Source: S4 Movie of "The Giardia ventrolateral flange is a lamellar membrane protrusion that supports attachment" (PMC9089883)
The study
The authors study the ventrolateral flange of Giardia lamblia trophozoites, a thin, flexible sheet of membrane around the lower edge of the cell. They deplete proteins with translation-blocking morpholinos, including Flangin, an actin-associated protein they named, and examine the flange, cell division and attachment.

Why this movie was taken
It is the control for a comparison with Flangin-depleted cells. The cells received a standard control morpholino that targets no Giardia gene; analyses were done about 24 h after treatment. Imaging is DIC (differential interference contrast) only, so there is no fluorescent marker and grey levels do not report any protein. It is a single panel with several trophozoites in view. The study recorded repeated stacks of focal planes; how this view was made from them is not stated. The printed clock runs from -508.1 to 48.6 s, about 7 s per frame on average; what time zero marks is not stated. There is no scale bar.

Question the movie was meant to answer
In control cells, how do the cell and its flange look over the course of division, and how long does cytokinesis take?

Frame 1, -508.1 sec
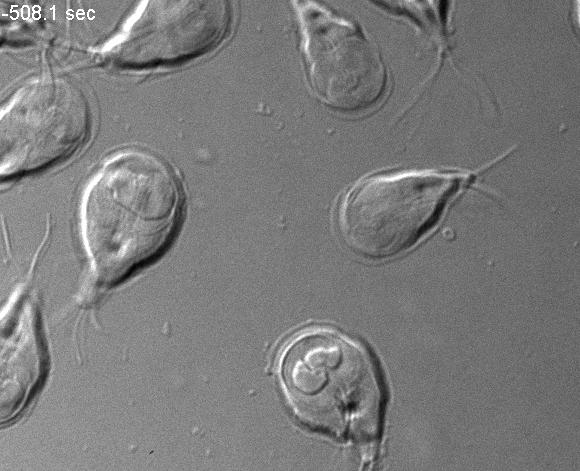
These are *Giardia* trophozoites, flattened parasites that hold onto a surface with a ventral disc, a spiral sheet of microtubules and associated proteins. Each normally carries two nuclei and eight flagella. Around the ventral edge lies the ventrolateral flange, a flexible membrane sheet. *Giardia* lacks myosin, so it has no conventional contractile ring. Earlier work indicates that its cytokinesis relies on flagellar forces and membrane delivery to the furrow, while two daughter discs are built and the parental disc is dismantled. A control morpholino leaves Flangin production intact, so this movie sets the normal course and duration of division, and the normal flange, for comparison with depleted cells.

At this point the cells are single bodies and none shows a cleavage furrow. Most are teardrop-shaped, with flagella trailing from the tapered tail, and the flange forms a thin rim outside the cell body at the rounded anterior end. Two broader cells look like candidates for division. The one in the close-up has curved edges crossing its anterior half, possibly parts of a reorganising or newly forming disc. The one at the bottom has two rounded lobes inside the disc outline, which could be paired nuclei or nascent discs. Unlabelled DIC cannot settle either identity yet.

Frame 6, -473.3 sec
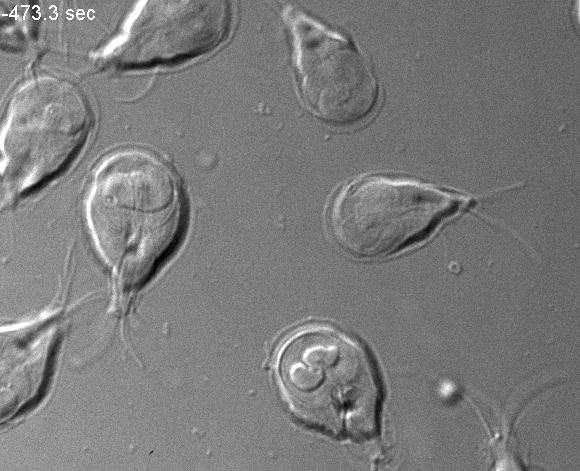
Neither candidate divider has begun to furrow, so these 35 seconds belong to the period before visible cytokinesis. The two-lobed cell stays in place while its tail flagella sweep, and both lobes keep their position inside the disc outline. This persistence argues against a passing fold. Paired, C-shaped rims would fit nascent daughter discs, but nuclei remain possible, and their slightly crisper edges could reflect focus.

The other broad cell turns slightly and its tail swings, while the anterior flange rim stays continuous. The curved edge across its anterior turns with the body, so this is more likely cell movement than disc remodelling. Flexing of the tail is probably powered by the flagella, whose axonemes run through the cell body, and several now splay from its tip.

Neighbouring cells pivot and shift, and a swimmer arrives near the two-lobed cell as another leaves, so motility continues after control treatment.

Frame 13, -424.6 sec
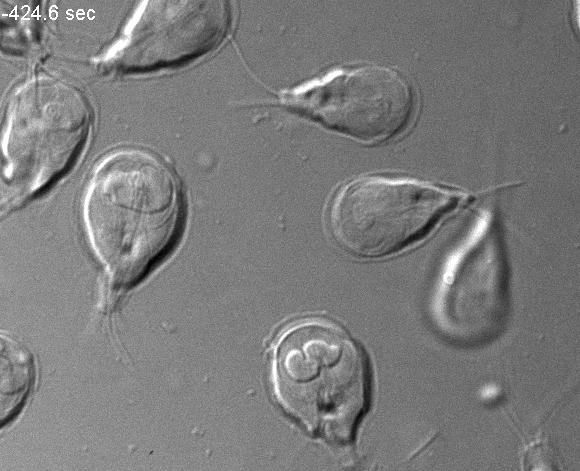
Cytokinesis has still not visibly begun: no cell has a furrow, and the two-lobed cell remains a single body on the surface. Its main change comes late in the interval, when its tail swings and the body turns slightly, drawing in one side near the anterior. The paired lobes turn with it and stay side by side, so they behave like structures held inside the cell, although this does not distinguish nuclei from nascent discs. The drawn-in side is probably flexing, but whether it persists as an early indentation remains to be seen. Behind the lobes, a dark pit keeps changing shape, perhaps because flagella beat there.

The other broad cell moves little apart from its tail and flagella, and shows no progress toward division. A neighbour pivots sharply between about -452 and -438 s, still rimmed by its flange. A newcomer settles beside another cell's tail but stays blurred, so it probably hovers above the surface, unattached.

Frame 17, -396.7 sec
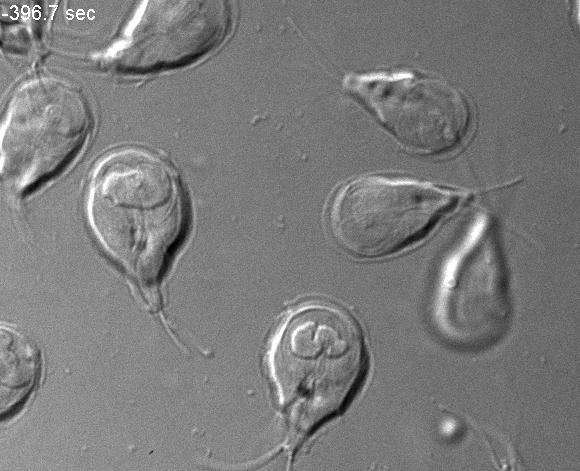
Cytokinesis has still not visibly begun, and the indentation left open earlier was not a furrow: the two-lobed cell's drawn-in anterior side has smoothed out again by -410.7 s, as expected of a flexing body. This cell then pivots as its tail swings, most strongly at about -403.7 s, and partly turns back. Its paired lobes follow each turn while keeping their cleft, so they are held firmly inside the cell, though whether they are nuclei or nascent discs remains unresolved. The dark pit behind them shifts with the tail, probably because flagellar bending deforms this region. Around the anterior, the flange persists as a thin, slightly uneven rim.

The other broad cell stays put, its tail bending from side to side, without dividing. A neighbour moves steadily, rounded end first, with its flange rim intact. The blurred newcomer hardly moves, so it may be tethered near its tail rather than freely hovering.

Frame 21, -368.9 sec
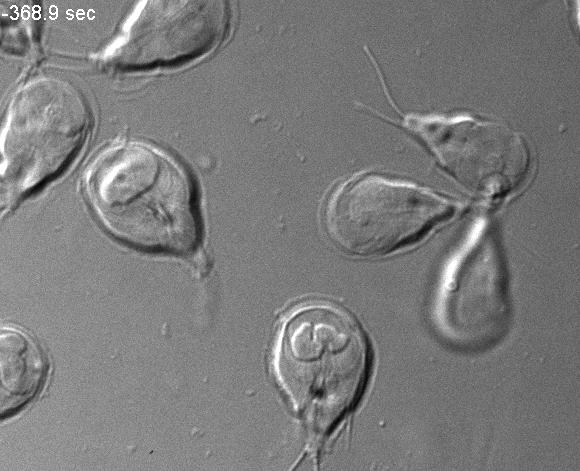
Cytokinesis has still not visibly begun, and the main event is a pivot by the other broad cell. After staying put until about -389.8 s, it swings its tail round by several tens of degrees while its anterior shifts little, so it probably turns on a partly attached disc, driven by tail bending and flagellar beating. Its oval anterior compartment turns with the body and looks more compact, but tilt or focus could explain this without disc remodelling. Its flange comes close to a neighbour's, yet both rims remain distinct.

The two-lobed cell straightens its tail and keeps its cleft lobes in place, with no furrow.

A smaller cell glides rounded end first onto the spot where two cells' tails meet. A small ring-like body first shows beneath its leading edge, and by -368.9 s lies at the blurred cell's tail end, so it is probably that cell's upturned tail or coiled flagella, although debris remains possible. The tail end stays at this junction, which strengthens the case for tethering.

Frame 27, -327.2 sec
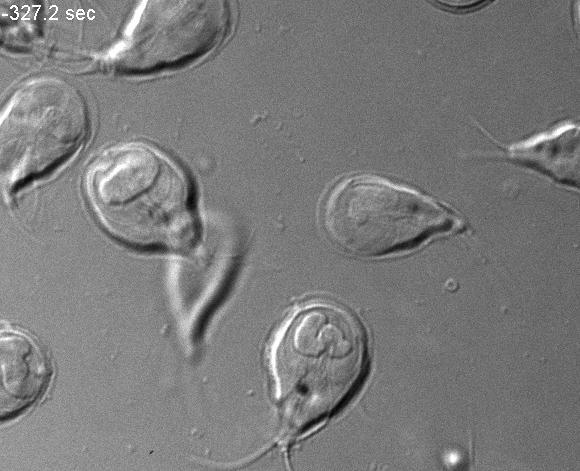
Cytokinesis has still not visibly begun; the interval is dominated by motility and the break-up of the cell cluster. The gliding cell advances rounded end first, fastest after -355.0 s, and leaves the ring-like body behind at the blurred cell's tail, where it now looks like a bent tail end. With the glider gone, the blurred cell disappears by -341.1 s, so its hold was temporary, perhaps through entangled flagella or tail contact. Another blurred cell then arrives over the first broad cell's tail, but cannot be identified as the same one.

The two-lobed cell turns late, its tail and flagella swinging aside by -327.2 s while the anterior stays in place, consistent with pivoting on an attached disc. The lobes turn with it, still cleft. Besides nuclei or nascent discs, they could outline the parental disc's central bare area. The flange remains a continuous anterior rim.

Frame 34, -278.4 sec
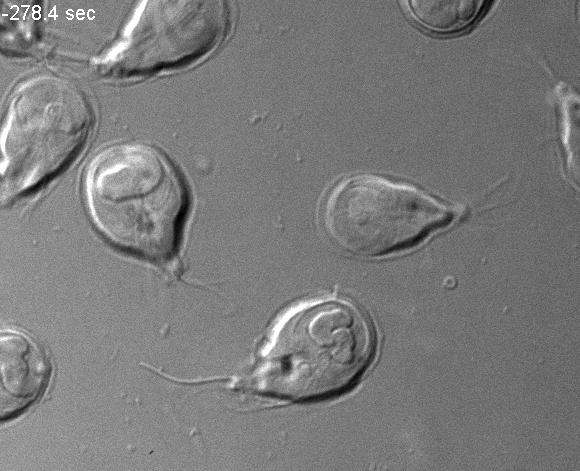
Cytokinesis has still not visibly begun. The two-lobed cell instead pivots again, swinging its tail through several tens of degrees, mainly before -299.3 s. It pauses until about -285.4 s, then turns a little further. Its anterior moves much less, consistent with a disc that still grips while the tail bends. One tail flagellum holds nearly the same curve through the pause, so continuous beating of that flagellum is probably not driving the turn.

The cleft lobes turn with the body, and fine arcs curve alongside them, as expected if disc microtubules spiral around a central bare area. A similar cleft oval shows in the cell at the lower left edge, and a partly visible cell at the top has comparable internal outlines, so the lobes are a weaker sign of division than earlier notes suggested.

A small spike at the flange margin persists and turns with the cell; it could be a flange protrusion or a flagellum tip. The other broad cell, freed of the blurred visitor by -320.2 s, beats its tail flagella and turns slightly, unfurrowed.

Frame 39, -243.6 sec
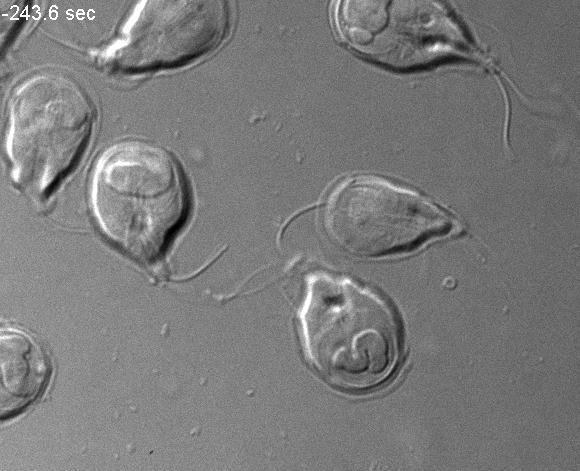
Cytokinesis has still not visibly begun; the two-lobed cell instead makes its largest pivot so far. It mainly flexes its tail until about -264.5 s, then swings through nearly a right angle, fastest by -257.6 s. The body turns almost in place, fitting rotation on a disc that grips loosely enough to swivel. Tail flagella take up different curves at each time point, so bending and beating probably supply the torque. By -243.6 s the posterior looks blunt and two-cornered while the tail tip blurs, so the tail has probably bent out of the focal plane; this is not evidence of a furrow. One flagellum reaches a neighbour's flange without visibly disturbing its rim.

The lobes keep their cleft throughout. The cell at the top advances rounded end first, revealing a scalloped internal edge beside a round body, although it is moving and unfurrowed. This further weakens lobing as a sign of division. The first broad cell stays in place, flagella beating.

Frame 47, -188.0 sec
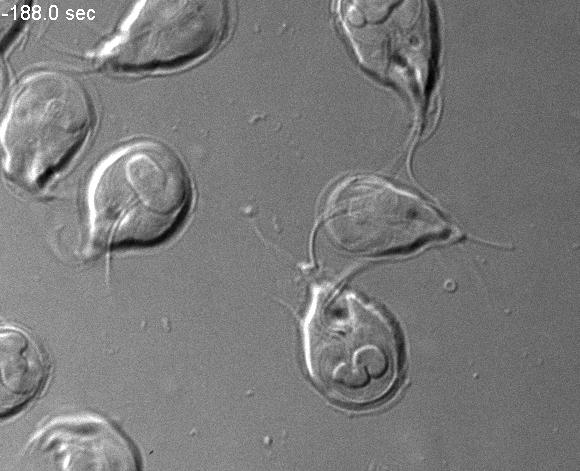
Cytokinesis has still not visibly begun, and the main event is a pivot by the first broad cell. Its tail bends first, shifting by -222.8 s while the anterior oval keeps its orientation. Between then and -188.0 s, oval and body turn together by roughly 50 degrees, with little displacement. The oval stays crosswise to the body axis, so it is held rigidly inside the cell, while paired lines running from it into the tail are probably flagellar axonemes. Tail bending leading body rotation fits torque applied about a disc that still grips but can swivel.

The two-lobed cell's tapered tail is back in focus by -236.7 s, supporting the earlier reading that its blunt end was a bent tail. It then stays in place as its flagella change curve; its lobes remain cleft. The top cell swings its tail abruptly between -215.8 and -208.9 s. A swimmer passes through at -208.9 s, and another cell enters below. Flange rims persist around the pivoting cells.

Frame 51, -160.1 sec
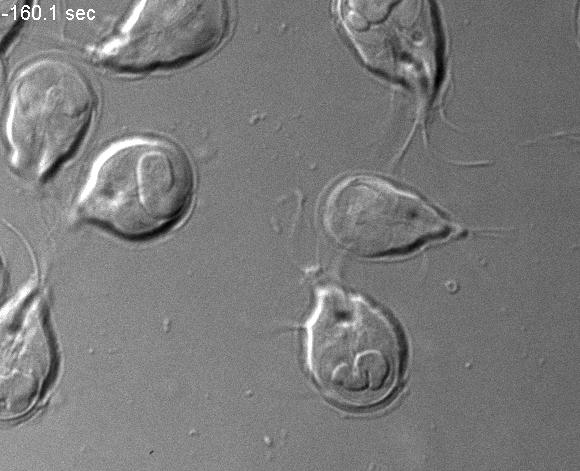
Cytokinesis has still not visibly begun, and the first broad cell continues to swivel on its disc. It holds its orientation until about -174.1 s while its tail flagella sweep, then turns by roughly 30 degrees, mostly between -167.1 and -160.1 s. Its anterior oval rotates by a similar amount without changing form, which fits a structure fixed within the cell rather than disc remodelling. At -188.0 s, a flagellum emerging beside the body lines up with the paired lines behind the oval, so some of these may be ventral flagella lying beneath the cell rather than axonemes running to the tail tip.

The lower-left cell comes further into view between the last two time points with its tail swung round and its rounded end nearby, probably another pivot. The two-lobed cell keeps its position and cleft lobes, although its long tail flagellum passes through several curves, showing that flagella can move without turning an attached body. The cell that entered below has gone by -181.0 s.

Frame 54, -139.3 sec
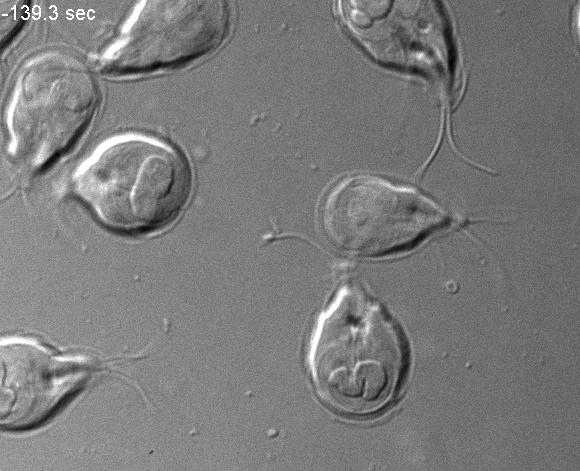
Cytokinesis has still not visibly begun, and the main event is a completed pivot by the lower-left cell. Its tail swings by almost a right angle, fast until -146.2 s and then slowing, while its splayed flagella keep changing curve. The lobed structure near its rounded end swings round with the body, so the whole cell turns, which supports the pivot suggested earlier. Tail bending and flagellar beating probably supply the torque, but its anterior is partly out of view, so its disc attachment cannot be judged.

The first broad cell turns a further 20 degrees or so in the same direction as before, and its anterior oval again rotates with it, as a structure fixed in the cell would.

The two-lobed cell stays in place while its blunt, two-cornered tail narrows to a point by -146.2 s, another reversible flexing of the posterior rather than a furrow. Its lobes remain cleft. One tail flagellum swings outward with a knob at its tip, perhaps attached debris or a curled end.

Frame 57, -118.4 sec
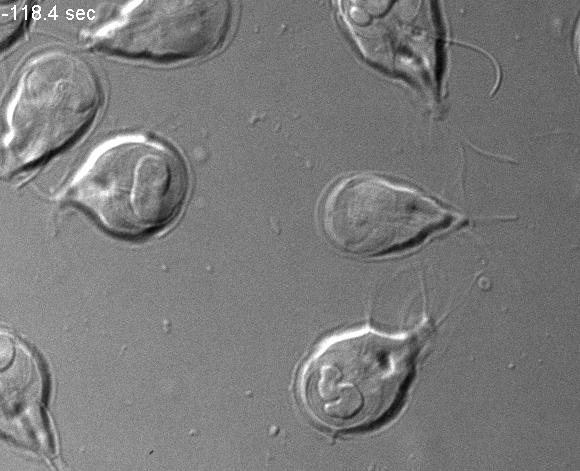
Cytokinesis has still not visibly begun; the two-lobed cell instead pivots again, by roughly 50 degrees. It turns slightly by -132.3 s, then swings fastest to -125.3 s and nearly stops. The cleft lobes and the surrounding disc outline rotate together while the anterior shifts only a little, consistent with swivelling on a gripping disc. Flagella change curve throughout, so their beating and the bending tail probably supply the torque. By -118.4 s one flagellum leaves the body at the corner beside the tail, the expected exit of a posterolateral flagellum. This suggests that the two-cornered posterior partly reflects normal anatomy, and the dip between corner and tail is not a furrow. The small spike at the flange margin again turns with the cell.

The lower-left cell also keeps pivoting, its tail turning by more than 60 degrees. The first broad cell holds its orientation and anterior oval while its tail moves in and out of focus, probably flexing away from the surface.

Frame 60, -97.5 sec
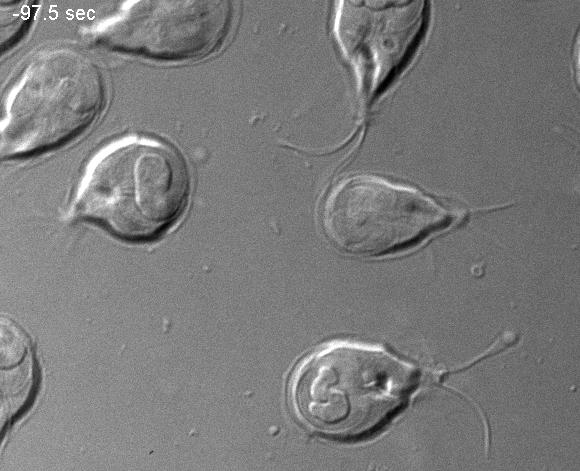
Cytokinesis has still not visibly begun, and the two-lobed cell keeps swivelling. Its tail bends first: by -111.4 s the tail has swung to one side while the cleft lobes have barely turned. Lobes and disc outline then follow through about 20 to 30 degrees by -97.5 s. This lag resembles the first broad cell's earlier pivot and supports tail bending as a source of torque about a gripping disc. The knob again marks one tail flagellum and moves with it, so it is probably part of the flagellum or stuck to it.

The first broad cell turns only about 10 degrees, its tail and crosswise oval moving together, so the oval still shows no sign of disc remodelling. The top cell swings its tail outward, then sharply back by -104.5 s, and one flagellum reaches a neighbour's anterior margin without visibly disrupting the flange rim. The lower-left cell's tail swings out of view, continuing its pivot.

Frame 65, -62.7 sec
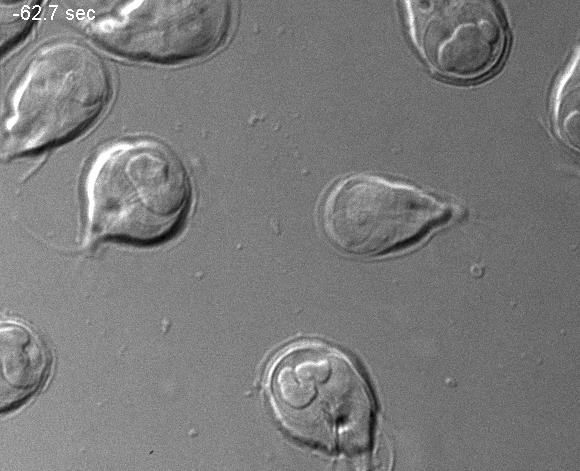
Cytokinesis has still not visibly begun, but the first broad cell's anterior oval begins to change form. It is closed until about -83.6 s, and a notch deepens in its anterior edge by -69.7 s, while the cell still holds its orientation. The cell then turns by about 25 to 30 degrees, and by -62.7 s the oval shows as a rounder loop with a curved line extending beside it. Because the notch came before the turn, and earlier turns left the oval closed, early disc remodelling is a fair reading, although tilt or focus could contribute. Its flange rim stays visible.

The two-lobed cell makes another large pivot, turning by roughly 70 to 80 degrees. It turns until -83.6 s, then its tail flexes briefly while splayed flagella sweep back at -76.6 s, before the tail bends strongly aside by -69.7 s and the turn slows. The cleft lobes rotate inside the unbroken disc outline, supporting rotation on a gripping disc.

The top cell reverses direction: its tail swings aside and out of view, and its rounded end comes into view, showing lobes like those of the two-lobed cell. This again argues that lobing alone does not mark division.

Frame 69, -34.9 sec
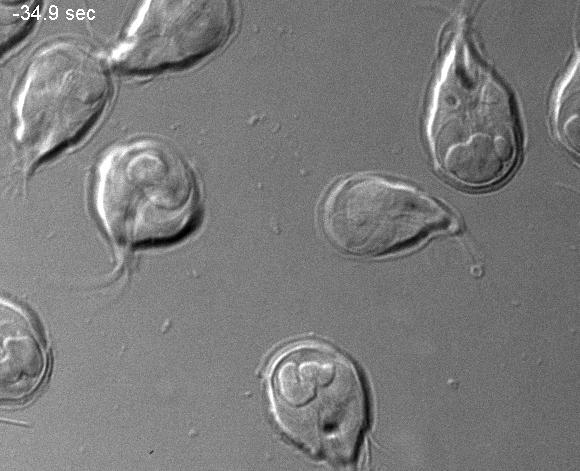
Cytokinesis has still not visibly begun, but the first broad cell's anterior oval continues to open. By -55.8 s it is no longer a closed outline: a curled loop stays near the anterior while a separate arc sweeps along the opposite side. Both persist through -41.8 s, and by -34.9 s they stand out as an S-shaped pair of curved bands, with flagella or their axonemes crossing toward the tail. The body turns only modestly meanwhile. This stepwise change, lasting tens of seconds, fits disc remodelling better than a single tilt or focus jump. The bands could be edges of the opening parental disc or of nascent daughter discs. Several flagella splay from the tail, and the outer rim has no furrow.

The top cell glides in rounded end first, mostly before -41.8 s, then slows near a neighbour's tail. Its scalloped edge and round body travel with it, inside a continuous flange rim. The two-lobed cell holds position, flexing its tail.

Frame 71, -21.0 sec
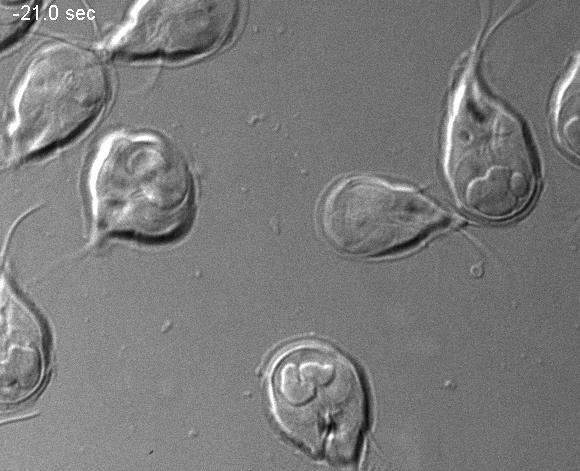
The first broad cell is probably remodelling its discs, although no definite cleavage furrow has opened. Its curved internal bands persist through both time points, which weakens the idea that a momentary tilt or focus shift produced them. The anterior band stays tightly curled, while the opposite arc follows a now fuller side of the body. They may be two nascent daughter discs, or parts of an opening parental disc.

The tail bends aside, mostly after -27.9 s, and the anterior margin becomes angular with a shallow dip by -21.0 s. This could be the start of an anterior indentation, but earlier dips were only flexing, so it must persist and deepen to count. The flange still rims most of the cell.

The top cell flexes its tail, then advances until its rounded end meets a neighbour's tail, its lobed structure still intact. The lower-left cell swings its tail back into view by -21.0 s, continuing its pivoting. The two-lobed cell stays put and undivided.

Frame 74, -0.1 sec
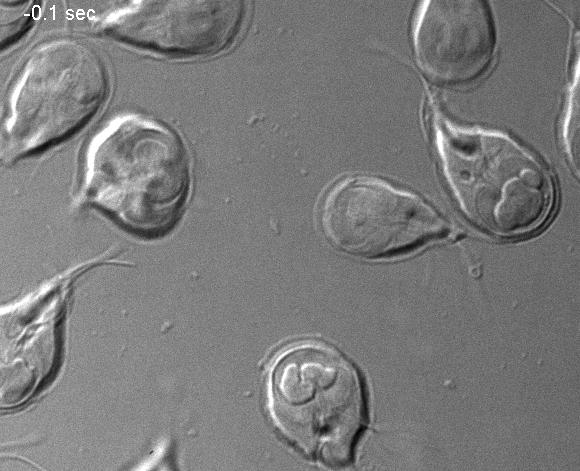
The first broad cell still shows no definite furrow as the clock nears zero, but its internal reorganisation persists, so it remains the likeliest cell to divide. The anterior dip seen at -21.0 s shrinks and is smoothed out by -0.1 s, so it was probably flexing rather than an early furrow. One band stays curled near the anterior and the opposite arc keeps its curve, while a further curved edge appears in the bulging side beside the tail by -0.1 s. Two nascent daughter discs plus remnants of the parental disc would fit, but changing tilt or focus could also reveal that edge.

Its tail flagella briefly meet or overlap those of the lower-left cell at -7.0 s, then separate as that cell's tail swings toward the surface beside it.

The top cell pivots, fastest after -7.0 s, its lobed structure turning with it inside an intact flange rim. A newcomer reaches its tail by -0.1 s. The two-lobed cell only flexes its posterior.

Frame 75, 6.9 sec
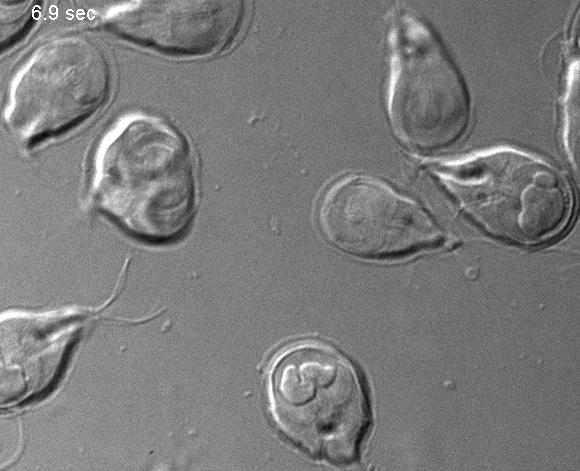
The first broad cell now gives its clearest sign that it is preparing to divide: two sets of nested arcs lie on either side of its long axis, with the tail at the opposite end. Each set curves like the edge of a spiral microtubule sheet, so they are probably two nascent daughter discs. This corrects the earlier reading of an anterior band and an opposite arc, because the two now look more like a side-by-side pair. The arcs could have become clearer partly through tilt or focus, since 7 s is very short for disc assembly. The anterior margin between them is flattened but not indented, so cytokinesis has not definitely begun, and the flange still rims much of the cell.

The newcomer advances rounded end first to the top cell's tail, while the top cell shifts and turns slightly. The lower-left cell swings its tail aside and splays two flagella. The two-lobed cell stays in place, undivided.

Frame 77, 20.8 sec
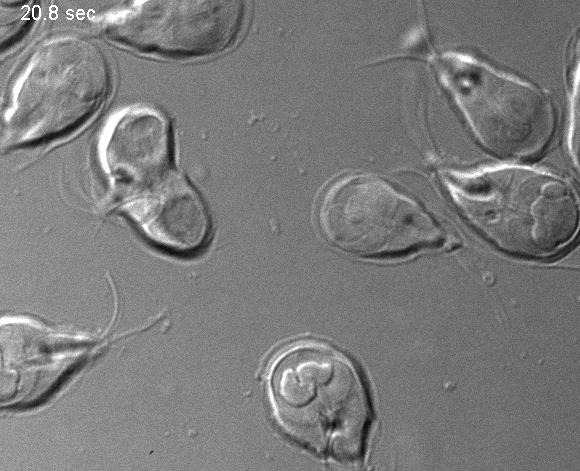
Cytokinesis has visibly begun in the first broad cell. The flattened anterior margin between the two sets of arcs dips by 13.8 s. By 20.8 s it is a deep cleft running toward the tail, leaving two rounded lobes joined at the posterior. Unlike the earlier flexing dips, this one deepens as the lobes spread apart. Each lobe carries one oval structure, strongly supporting two daughter discs and an anterior-to-posterior furrow between them.

The flange outlasts the first dip: at 13.8 s a thin rim still runs outside the notch and along the side of one lobe. By 20.8 s no separate rim can be followed around the cleft or the outer lobe, and only a band along one flank remains. The flange may be drawn in as the furrow opens, but rounding and lifting of the lobes would hide a thin sheet too.

Such fast cleavage fits *Giardia*'s myosin-independent division: the daughters probably pull apart using flagellar forces, while membrane delivery supplies new surface. Flagella do splay from the shared posterior, but neither their force nor membrane delivery can be read in DIC.

The newcomer pivots by 13.8 s, then slides along the top cell's flank. The two-lobed cell and top cell remain undivided, so their lobes were not marking imminent cleavage.

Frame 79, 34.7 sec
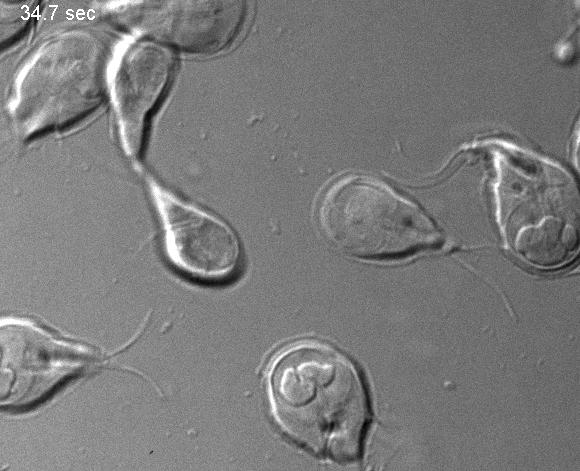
The dividing cell's daughters are now pulling apart in opposite directions, and cytokinesis is close to complete but not finished. By 27.7 s the cleft has reached the posterior, leaving a short waist as the lobes swing toward a tail-to-tail line. By 34.7 s each daughter is a teardrop, rounded end outward, and a thin bridge joins their tails. The straight, tapering necks suggest tension, probably from flagellar propulsion, disc grip or both; earlier work found that *Giardia* daughters swim apart before abscission. One oval disc-like structure persists in each daughter, supporting the earlier reading of two daughter discs. Paired lines crossing the lower daughter and emerging at its side are probably flagella.

Since the furrow appeared between 6.9 and 13.8 s, cleavage has lasted about 21 to 28 s so far. A complete flange still cannot be traced around either daughter.

The top cell pivots with its lobes intact as the newcomer turns away and leaves view. The two-lobed cell remains undivided.

